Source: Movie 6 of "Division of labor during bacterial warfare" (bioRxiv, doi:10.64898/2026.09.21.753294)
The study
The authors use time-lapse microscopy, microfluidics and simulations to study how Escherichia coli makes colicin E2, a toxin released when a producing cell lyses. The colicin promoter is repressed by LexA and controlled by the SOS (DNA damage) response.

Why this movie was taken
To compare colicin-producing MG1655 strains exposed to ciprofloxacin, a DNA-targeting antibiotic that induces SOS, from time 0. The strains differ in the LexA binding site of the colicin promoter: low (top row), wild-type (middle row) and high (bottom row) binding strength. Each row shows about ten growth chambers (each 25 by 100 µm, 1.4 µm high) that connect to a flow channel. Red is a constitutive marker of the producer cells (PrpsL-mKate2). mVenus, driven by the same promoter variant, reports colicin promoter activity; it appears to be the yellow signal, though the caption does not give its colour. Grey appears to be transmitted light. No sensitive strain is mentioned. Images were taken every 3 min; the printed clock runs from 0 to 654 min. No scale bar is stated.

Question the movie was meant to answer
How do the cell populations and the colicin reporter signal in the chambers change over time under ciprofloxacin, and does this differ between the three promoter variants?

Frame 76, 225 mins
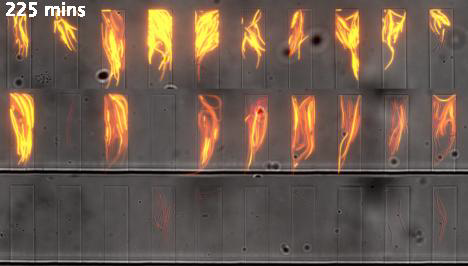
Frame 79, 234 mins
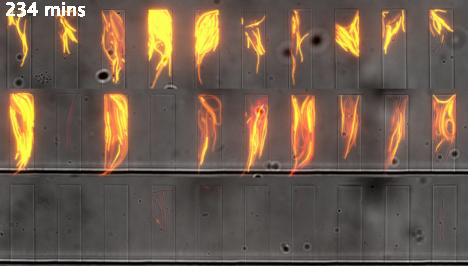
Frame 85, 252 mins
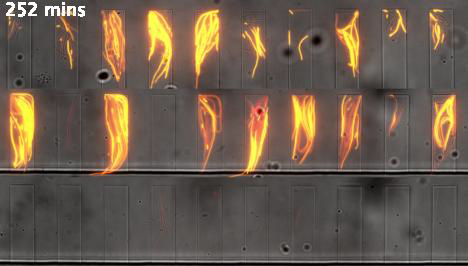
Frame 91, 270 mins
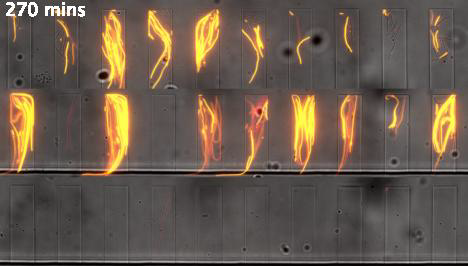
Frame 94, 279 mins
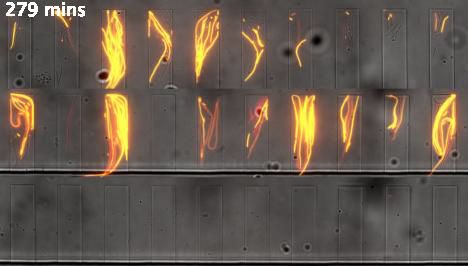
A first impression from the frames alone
Two successive waves of firing in one colony: bright cells go, then dim siblings light up. Frames: the colony is strongly mVenus-bright at 225 min. It becomes mostly dim by 234-240 min after its brightest filaments are lost, then is strongly bright again by 270-279 min in the filaments that remained. The other weak-binding colonies are mostly depleted by then. Inference: responders may be recruited in cohorts, so a reserve of low-activity cells fires only after the first cohort has gone. The second wave could reflect slow drug-driven SOS in laggards, or DNA damage from colicin released by the first cohort, which immunity protein should limit. Sequential cohorts would spread toxin release over time.

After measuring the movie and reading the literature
Dim cells brighten after bright siblings are lost
In one chamber of drug-treated bacteria, the brightest toxin-making cells vanished within about ten minutes and their dimmer siblings became bright over the next forty, but of two siblings that could be followed one was already brightening steadily and one sped up afterwards, so the movie cannot say whether the first loss set off the second rise.

What cannot be tested comes first. Whether the first loss causes the second rise needs a strain that cannot lyse, or whose toxin is inactive, and tracking in the raw channels. Neither is available, and the tracks possible here disagree.

The event itself is real, in one of ten weak-binding chambers. The reporter signal stayed near 54 until 228 min, fell to 24.5 by 237 and rose to 86 by 279. The fall is the loss of a compact group of very bright cells. One at the closed end disappears within 3 min and remnants appear in the core, suggesting lysis, though filaments near the open end may have washed out. The rise is brightening of filaments that stayed: the pixel median almost tripled while cell area grew about 1.4-fold. Clipping is slight and no frames repeat.

Two filament tracks could be measured. The upper-right arc was already rising before the loss and shows no consistent acceleration in four window placements. The upper-centre band rose slowly before, and faster afterwards in eight of eight placements, although that trace shifts among adjoining filaments. Cells on the right wall stayed dim, and the dimmest quarter of pixels was flat beforehand. So a held-back group is neither shown nor excluded.

Across the movie the evidence leans towards staggered timing. In 10 of 18 populated weak-binding and wild-type chambers, the signal reached half its peak without an earlier abrupt loss. Of 43 abrupt losses, 10 were followed by a clear rise of the dim half; the slope after a loss did not differ significantly from time-matched chambers (p=0.14). The change in slope did (p=0.02), but a loss biases that measure. Against this, chamber 3 reaches half its peak at 252 min, the latest in its row (others 153-210), though within the wild-type range. Rebounds to a new maximum occur in 3 of 10 weak-binding and 2 of 8 populated wild-type chambers, which fits either view.

The preprint uses this movie for extinction curves and says weak-binding cells lyse together within minutes. It does not show the second peak. Its Fig 6C shows neighbour activation after a first lysis without the drug. Staggered colicin E2 expression under continuous DNA damage was published in 2015 (PMC4353708). I put staggered timing at about 60% and help from the first loss at about 30%. What remains new is a loss-and-rebound in one chamber under ciprofloxacin, of unknown cause.

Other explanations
1) Colicin released by the first cohort, or space or nutrients freed by its loss, speeds the second: about 30%. For: the acceleration in 1 of 2 filament tracks, the change-in-slope statistic (p=0.02), and the paper's report of boosted expression in neighbours for about 30-40 min after lysis without drug. Against: the change-in-slope statistic is biased, because a loss is partly a fall in the pre-loss signal and changes which cells remain; post-loss slope alone is not significant (p=0.14); the arc filament did not accelerate; right-wall cells stayed dim. 2) Regrowth or movement without brightening: about 5%. Area rose about 1.4-fold while mean signal rose 3.5-fold and pixel median nearly tripled. 3) Display, focus or glare: about 5%. No repeated frames, little clipping, other chambers do not dip together; glare does make the dim cells harder to see beforehand. 4) First loss is flushing, not lysis: concerns the loss only. A bright cell at the closed end is gone between 228 and 231 min and remnants appear in the core, which suggests lysis, but bright filaments near the open end at 231-237 min may have left. Probably mixed.

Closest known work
PMC4353708 (opened), nearest: single-cell time-lapse under mitomycin C; at low stress cells switch on colicin E2 over more than 200 min, at high stress within 15 min. Same: operon, staggered switching under continuous DNA damage. Differs: mitomycin, no LexA-site variants or growth chambers. PMC7372221 (opened): a competitor's DNase colicin triggers mass self-lysis; autoinduction by clonemates described. PMC5292716 (opened): dynamic hotspots of expressers, cells switching on later. PMC7055308 (not opened): timing of colicin E2 release. Left as new: only a loss-and-rebound within one chamber under ciprofloxacin, cause unknown.

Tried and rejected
Whole-chamber signal as a test of triggering: mixes loss with brightening. Top-region mean (flat 225-237 min, rising from 240): goes the way of triggering, but the bright core drifts out of the region. First event-triggered slope: not matched for time, repeated with time-matched chambers. Left-diagonal and left-wall windows: neighbours move through. Lower right-wall window (45-60 px): bright cells pass through it. Movie 5 low-binding chamber: no trough deeper than 0.66 of the prior peak, but without drug and with dividing cells, so not a matched control. Rebounds scored in WT chambers 2, 4 (no colony by this measure) and 5 (nearly empty at the trough) were discarded. My first draft called the trigger idea unsupported from one filament; the second track removed the ground for that.

